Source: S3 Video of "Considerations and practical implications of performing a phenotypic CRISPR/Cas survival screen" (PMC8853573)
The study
FSHD is linked to misexpression of the transcription factor DUX4. The authors built the 'DIE' (DUX4-Inducible Expression) line from an adherent, diploid clone of the human leukemic line KBM7. It carries a DUX4 transgene under a tetracycline-responsive element and constitutively expresses rtTA3, so that adding doxycycline switches on DUX4. They characterise this line before using it for a knockout screen.

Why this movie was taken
It is part of the functional characterisation of the line. DIE cells were given doxycycline (100 ng/ml according to the caption) and imaged live on a confocal microscope for 12 hours. Companion movies show doxycycline-treated parental KBM7 cells and untreated DIE cells. Grey is the transmitted-light image; green is AnnexinV-Alexa Fluor 488, added to the medium as a marker of apoptosis. Single panel, 50 frames, 1024 by 1024 pixels; no clock or scale bar is visible in the frames seen, and the frame interval is not stated.

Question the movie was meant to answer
Do the appearance and AnnexinV staining of DIE cells change during doxycycline exposure and, if so, how and when?

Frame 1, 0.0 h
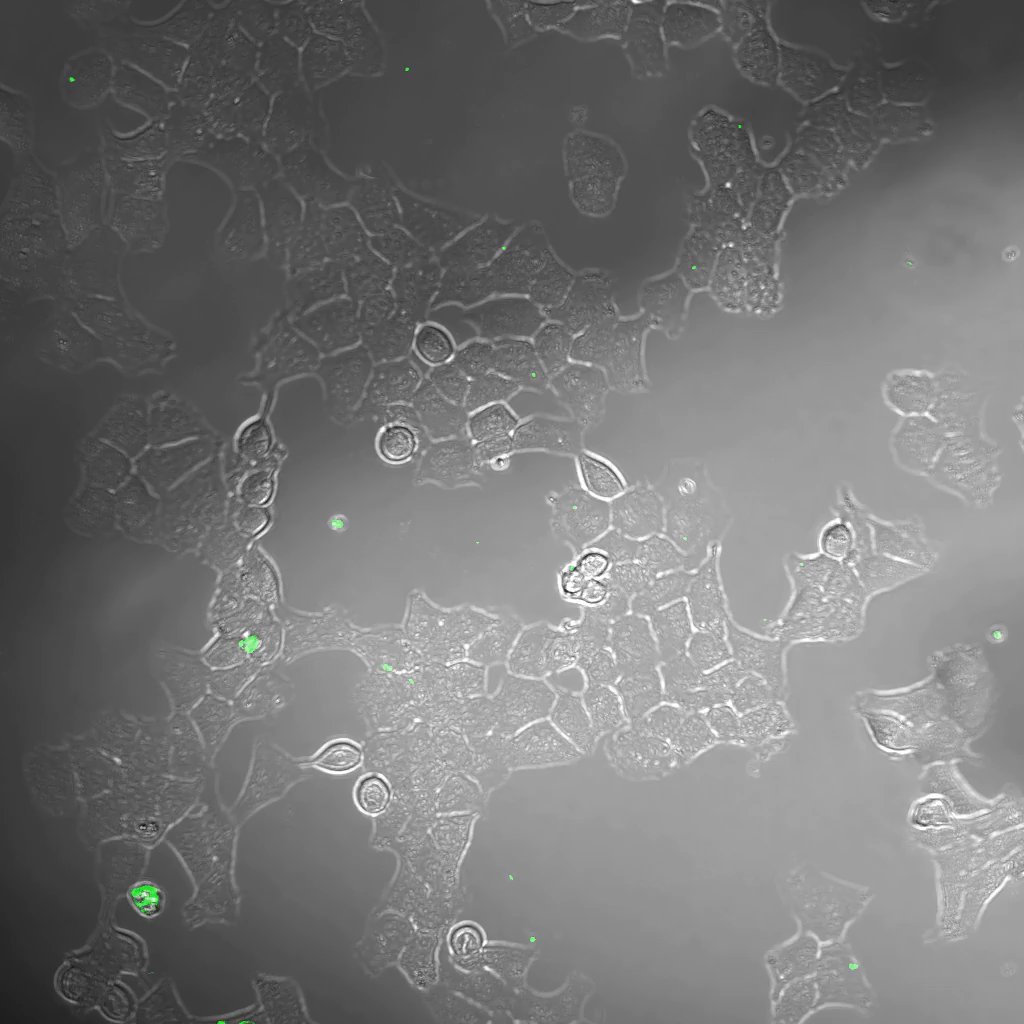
DIE cells carry a switch wired to a toxic gene: constitutively made rtTA3 should bind doxycycline, dock on the tetracycline-responsive element and drive transcription of DUX4. In other cell models, DUX4 turns on early-embryonic genes and repeat elements and often ends in apoptosis. The protein must first be made and its targets expressed, so a delay before any visible damage is expected. AnnexinV reports a late consequence. Healthy cells use flippases to keep phosphatidylserine on the inner leaflet of the plasma membrane; in apoptosis, caspases inactivate flippases and activate a scramblase, exposing the lipid to AnnexinV. The probe also enters ruptured cells, so it cannot by itself separate apoptosis from other lysis.

At this point the population looks healthy. Most cells are spread thin in cohesive islands, with distinct borders between neighbours and broad free edges, so adhesion and cytoskeleton are intact, and these cells exclude AnnexinV. A minority are rounded and refractile but unlabelled; some are probably in mitosis, others loosely attached. AnnexinV marks one shrunken, rounded cell strongly, along with scattered small fragments and debris, probably the culture's background death rather than a DUX4 effect. This is the baseline, although how long doxycycline had already been present is not stated.

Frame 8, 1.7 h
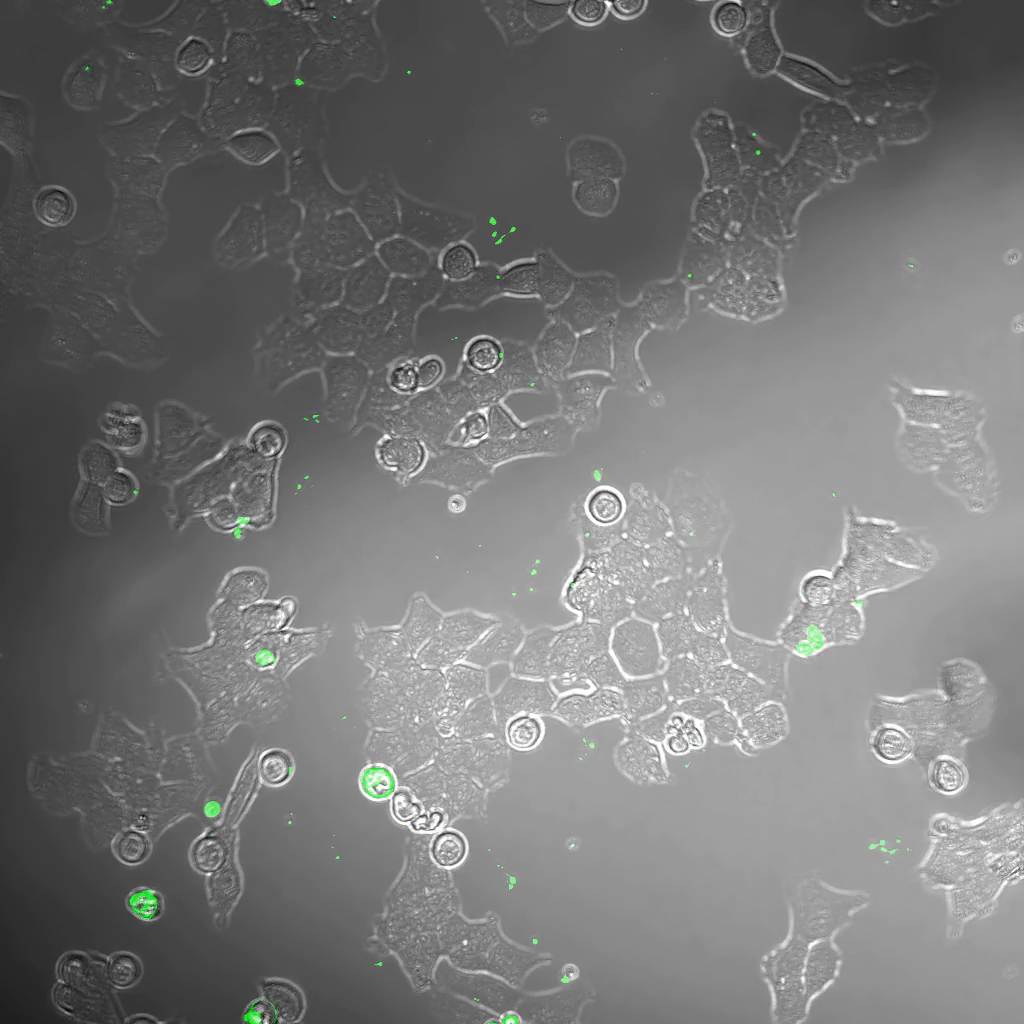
The DIE cells are starting to lose their grip on the substrate and on each other, ahead of most phosphatidylserine exposure. Many more cells are rounded and refractile, yet few carry AnnexinV. Part of this rounding is mitosis: at least four round cells split in two by 1.4 h, two of them after showing a chromosome plate, and three daughter pairs spread again unlabelled. Two tapered cells at free edges, however, pulled in and stayed round for about 1 to 1.5 hours without dividing, which favours detachment for them. The islands have also thinned and split, as the bridge joining two of them stretched and parted. Outside mitosis, rounding probably reflects actomyosin contraction with failing adhesions, as in early apoptosis. Blebbing alone is not yet commitment: a lobed, unlabelled cell at the edge of the central island had flattened by about 0.5 h.

One dying cell shows one possible order: already round, it became lobed, then acquired AnnexinV about an hour into the movie, ending as a labelled rim around a largely unlabelled interior. That pattern fits lipid exposure on a still-intact membrane rather than rupture.

DUX4 is a plausible driver, but without its direct readout or the untreated control here, ordinary turnover and imaging stress remain possible.

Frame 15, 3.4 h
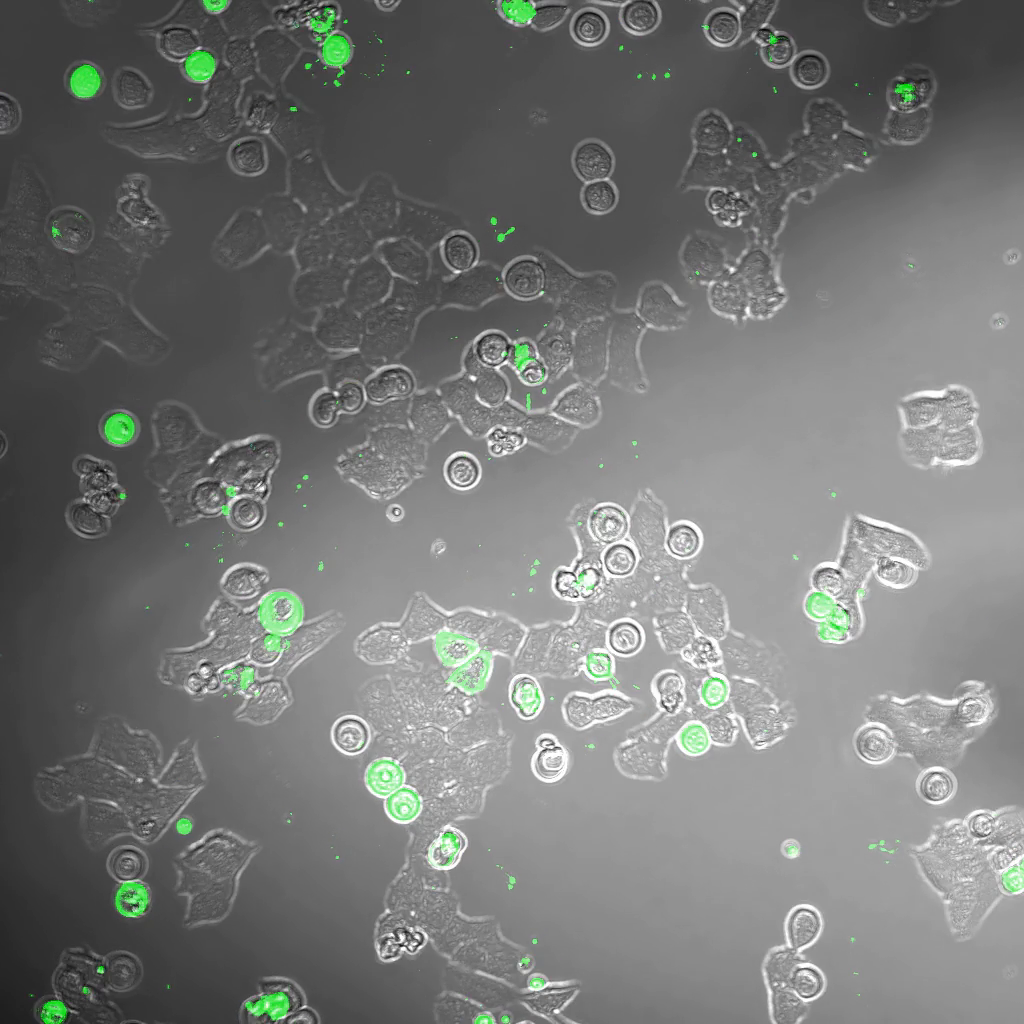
Death is now spreading through the DIE population, but asynchronously: AnnexinV-labelled area is about five times that at 1.7 h and positive cells have appeared in separate islands, while many neighbours remain flat and unlabelled. The islands are also losing cells to rounding and blebbing.

Individual cells take different routes. The lobed neighbour of the earlier rim-labelled cell gained AnnexinV, then became smooth and round within about an hour. Another rounded cell first acquired a labelled outline, then swelled as signal filled its cytoplasm around an unlabelled core. That fits phosphatidylserine exposure followed by membrane failure, probably secondary necrosis, although a lytic death is possible. Two adjoining cells labelled in succession while still spread, so rounding need not come first. Nor does rounding guarantee death. In a small tapered group, one round cell lined up a chromosome plate by 2.0 h and split by 2.2 h while its spindle-shaped neighbour contracted beside it; the whole group then flattened unlabelled. At least one cell therefore still completed mitosis as deaths multiplied around it.

Uneven DUX4 levels or apoptotic thresholds could explain this staggered timing, but neither is measured here.

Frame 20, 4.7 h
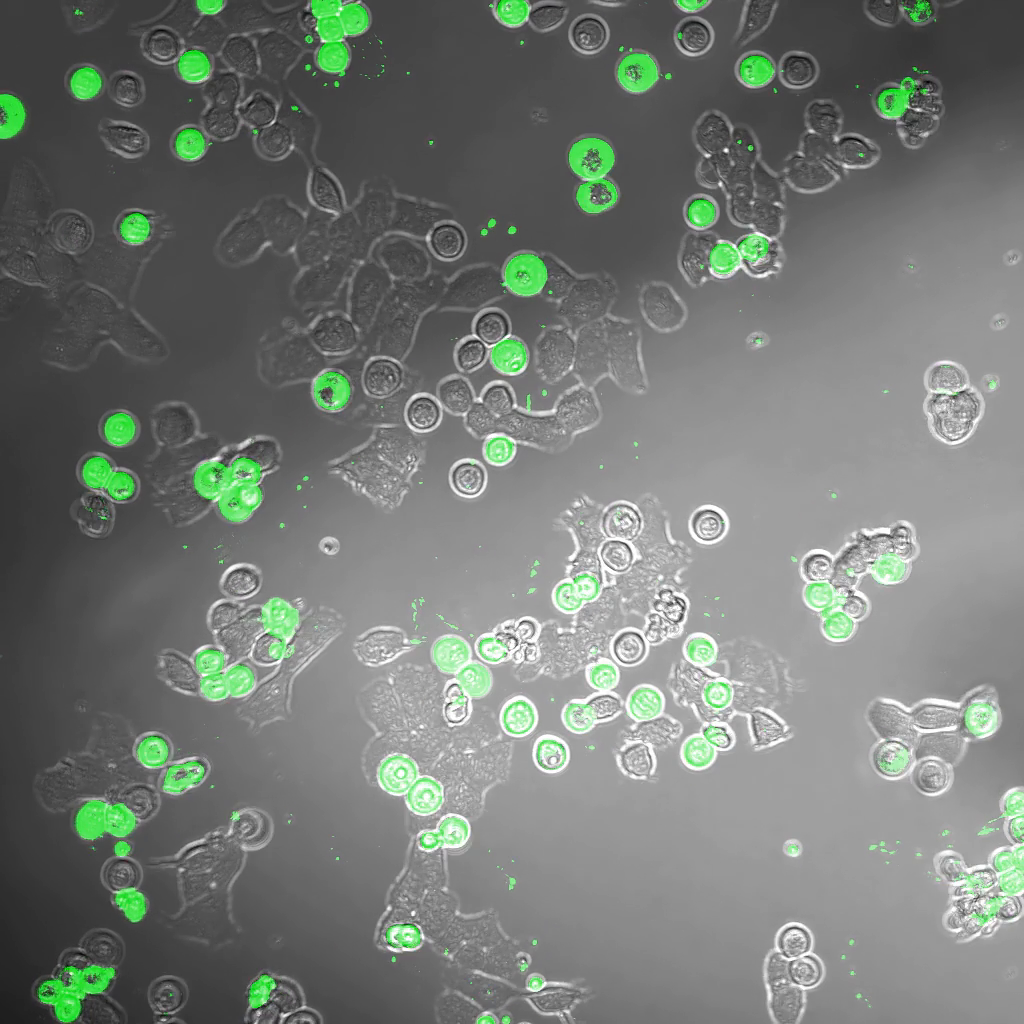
The DIE population has moved from scattered deaths to a wave: AnnexinV-positive cells and labelled area have nearly tripled since 3.4 h, the steepest rise so far. A common sequence now repeats: attached cells contract, bleb unlabelled, bind AnnexinV, then become smooth and round, often within half an hour to an hour. The lower-left island follows much of this course, and several neighbours in the lower-right island go from flat to blebbing and labelled within about an hour. Blebbing probably reflects caspase-activated actomyosin contraction; the later smoothing suggests failing contractility and swelling as the membrane loses integrity, as in secondary necrosis.

Other routes persist. A round cell on the upper central island gains a labelled periphery without obvious blebbing, then its interior largely fills within half an hour, and a round pair labels one after the other. The two cells labelled while spread have now rounded, and the earlier swollen cell has crumpled, supporting membrane failure.

Clustered timing could reflect similar DUX4 levels among related neighbours, but some flat cells still exclude AnnexinV, so commitment remains uneven.

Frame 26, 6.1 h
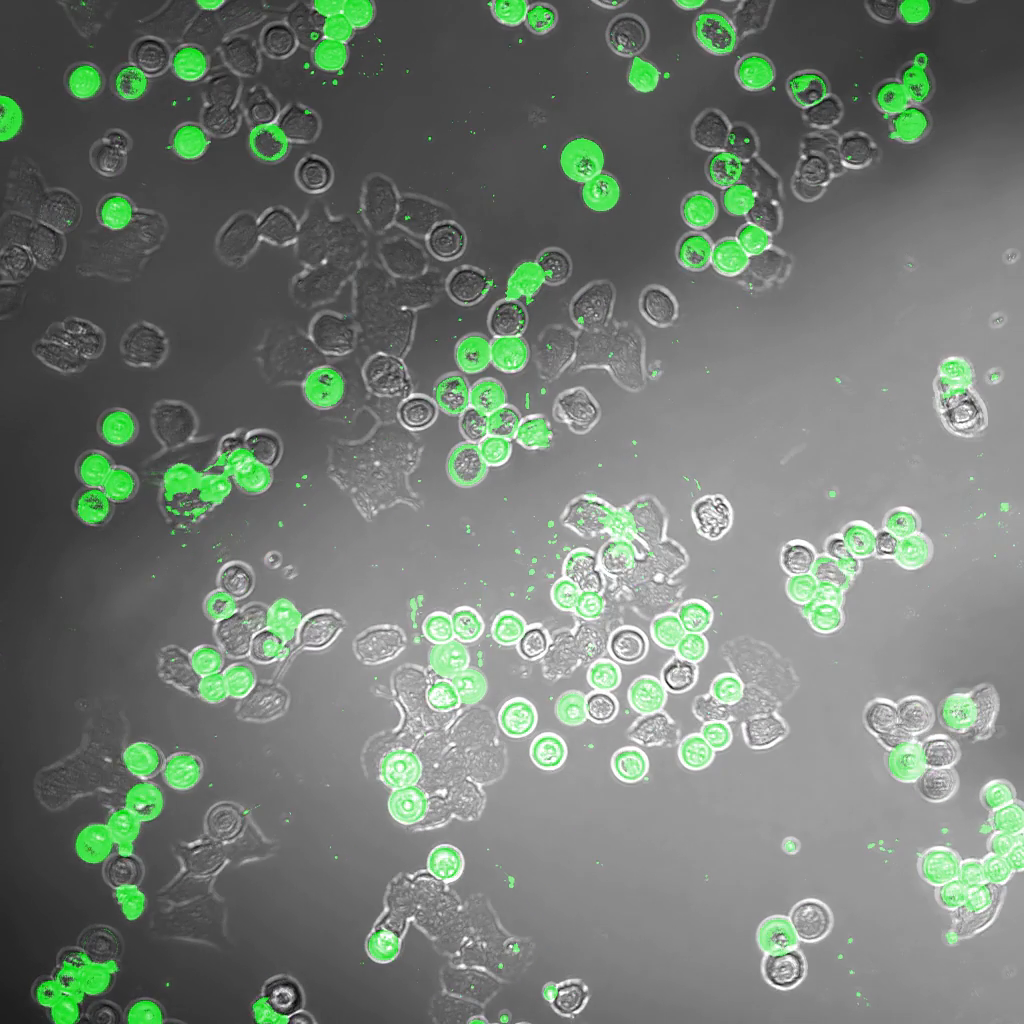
The death wave is now reaching the flat reserve of the DIE islands, and the first labelled cells are bursting. The cells that were blebbing at 4.7 h have mostly become smooth and AnnexinV-positive, including those beside the central cluster and in the two right-hand groups. Below the central island, attached cells still unlabelled at 4.7 h contract, bleb and then label within about an hour, while spread cells elsewhere retract into separate bodies, some still joined by thin tethers.

The slow, variable step seems to be reaching execution. One isolated cell, round and unlabelled for over two hours, became lobed within about a quarter-hour, probably when caspases drove cortical contraction. At the top of the central island, a round cell gained a labelled rim by 5.4 h without obvious blebbing, then broke up by 5.9 h and scattered AnnexinV-positive material over its neighbours.

Two swollen, filled cells also collapsed into small, angular remnants, one with a spray of particles at 5.6 h, strengthening the case for late membrane failure. AnnexinV also spreads raggedly over a flat cell beneath collapsing dead neighbours, either from its own lipid exposure or from their membrane debris. Other flat cells still exclude the probe.

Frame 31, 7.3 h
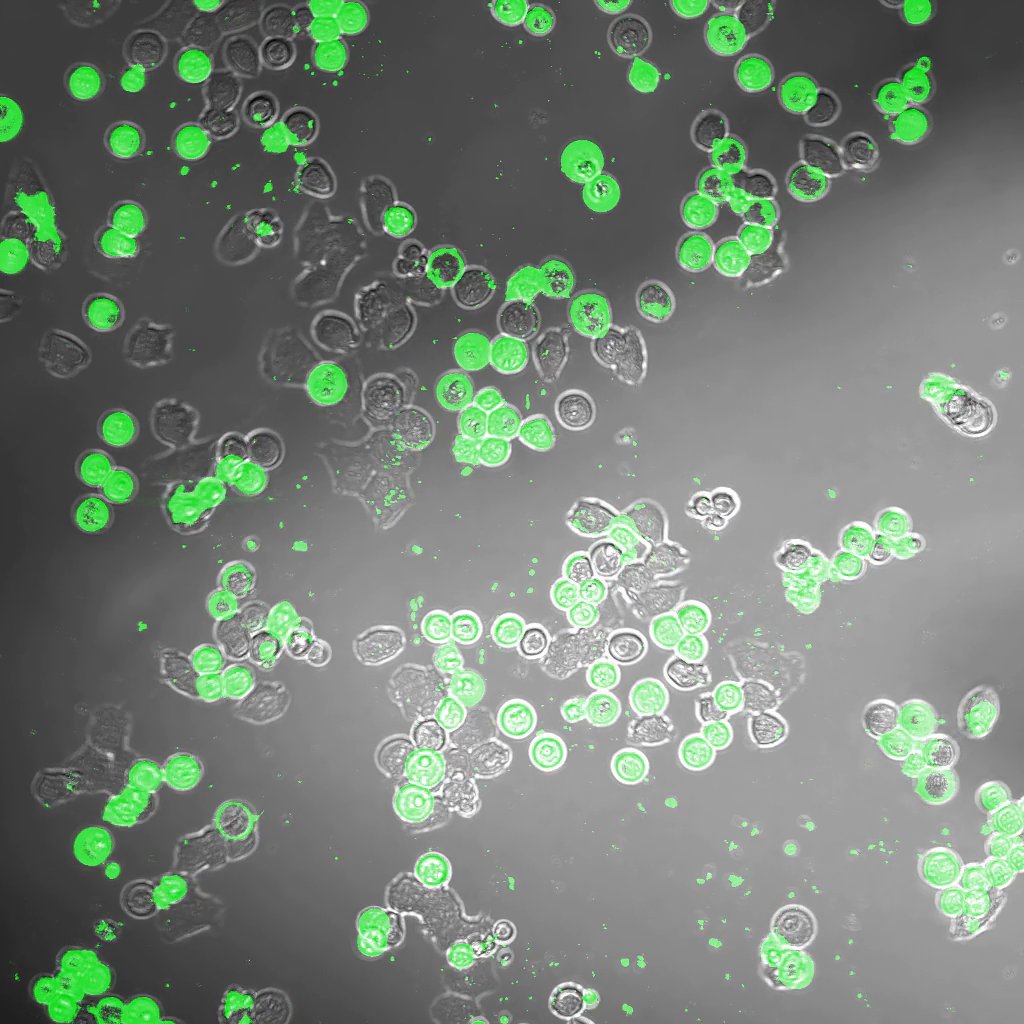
The DIE cells continue to end in two ways: the familiar execution sequence and abrupt membrane breakup, which is now seen in several groups. In the upper-left pair, one cell goes from lobed to AnnexinV-labelled in about a quarter-hour, then becomes smooth and largely filled within another half hour. Cells leaving the upper central island follow the same course.

Rim-labelled cells can disintegrate instead of filling. One kept a bright outline around an unlabelled interior for about three-quarters of an hour, then broke up by 6.9 h into fragments and a compact, angular labelled remnant. A similar cell beside the labelled cluster of the upper central island broke up by 6.4 h, and labelled particles then collected on a flat neighbour; at the same time the right-hand group shed a burst of fragments. This probably reflects lysis after lipid exposure. It also favours debris over the flat cell's own lipid exposure for the ragged label I noted earlier, so labelled area overstates death among survivors.

Blebbing is not a fixed timer: the isolated lobed cell still carries only specks of AnnexinV after more than an hour. Several spread cells also persist, though their islands keep breaking up.

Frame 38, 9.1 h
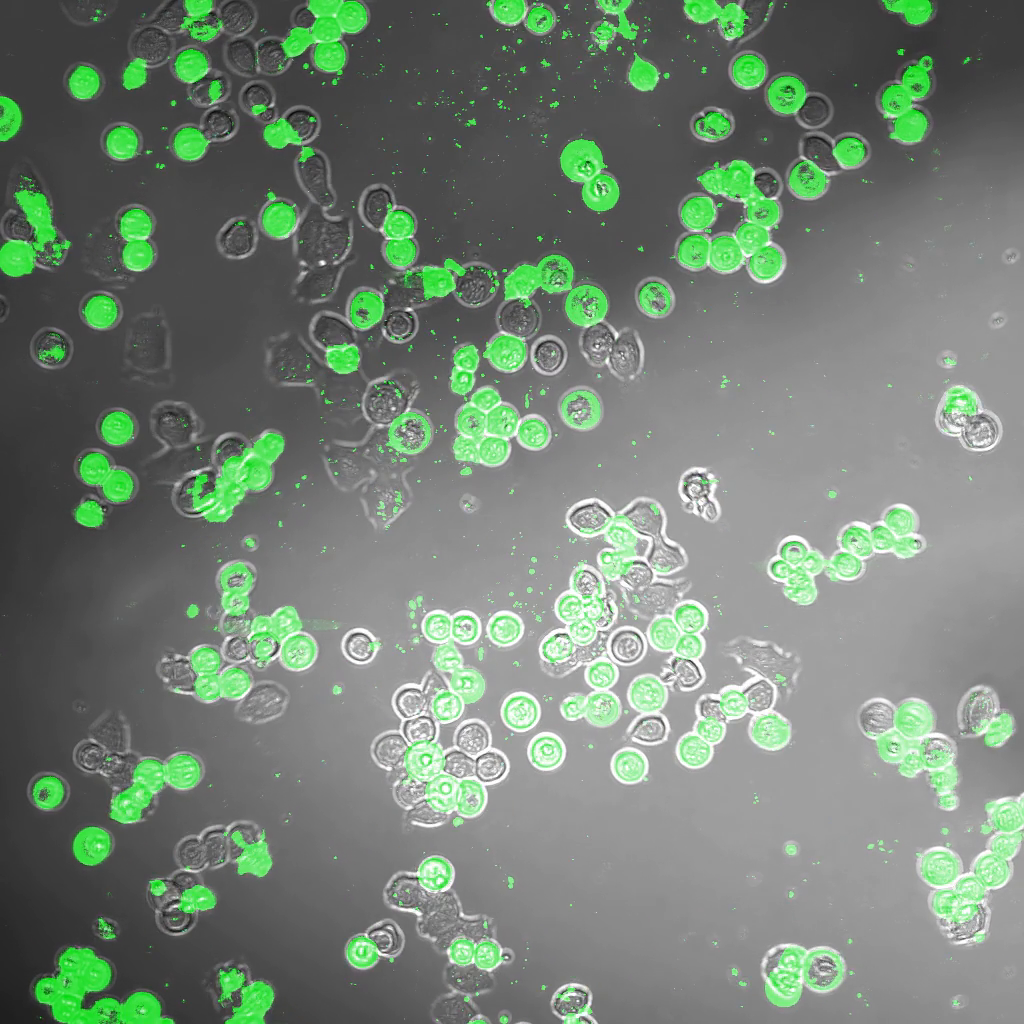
The DIE population is now breaking up dead cells as well as killing new ones. A smooth, AnnexinV-filled cell beside the upper central island stayed intact until 8.3 h, then became a spray of labelled particles around a ghost by 8.6 h. By 8.8 h most particles had dispersed and a smaller, angular labelled body sat against a neighbouring cell, probably its collapsed remnant. Filling therefore does not protect a cell from rupture, probably because its degraded cortex fails. A burst cell can persist as a small remnant, so labelled area is a poor count of deaths.

New entry continues. A nearby attached cell contracted and blebbed by 7.8 h, started to label by 8.3 h, then became round and largely filled. In the lower central island, spread cells have drawn into rounded, often unlabelled bodies, further depleting the flat reserve.

The isolated lobed cell still carries only specks of AnnexinV after about three hours, so its scramblase step may be delayed or blocked. The particle-decorated flat cell also keeps its spread outline, supporting debris over its own lipid exposure.

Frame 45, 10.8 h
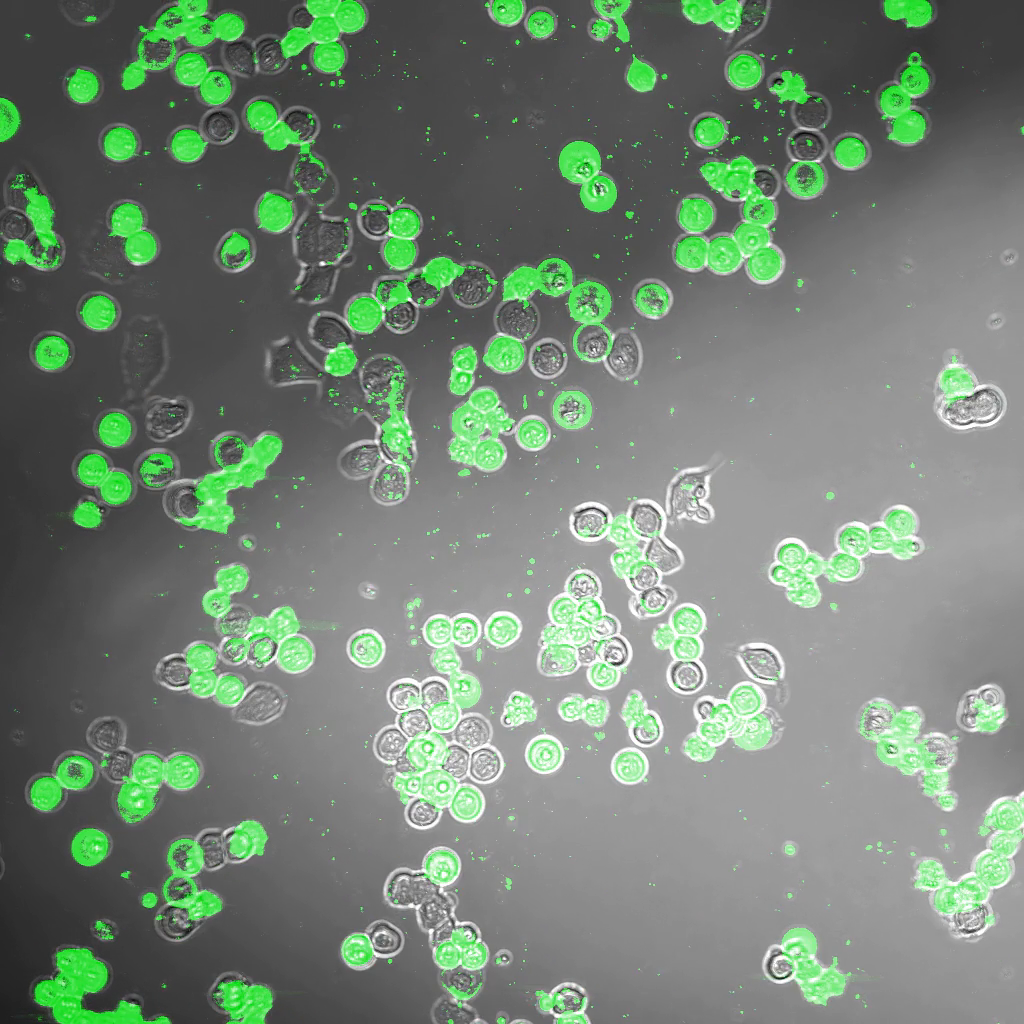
The DIE population is still feeding its last spread cells into death, while remnants of dead cells coat survivors. Below the upper central island, a rim-labelled cell held together until 9.3 h, broke up by 9.6 h, and left AnnexinV-positive material across its neighbours. Two flat cells beneath it then rounded by about 10.5 h with only specks of label, again separating debris from their own lipid exposure.

To the left, a tailed cell retracted and, with a body beside it, formed two contracted cells. The lower labelled first as a local patch by 10.5 h; the upper remains lobed and unlabelled. Another cell became lobed by 9.3 h, and its small patch enlarged over the next hour, so exposure or membrane leakage probably begins locally here.

The long-lived isolated lobed cell now appears to have partly respread, with a thin process, although it keeps some blebs and carries only specks of AnnexinV. That weakens my suggestion of a blocked scramblase: its blebbing may have been reversible contractility rather than committed apoptosis.

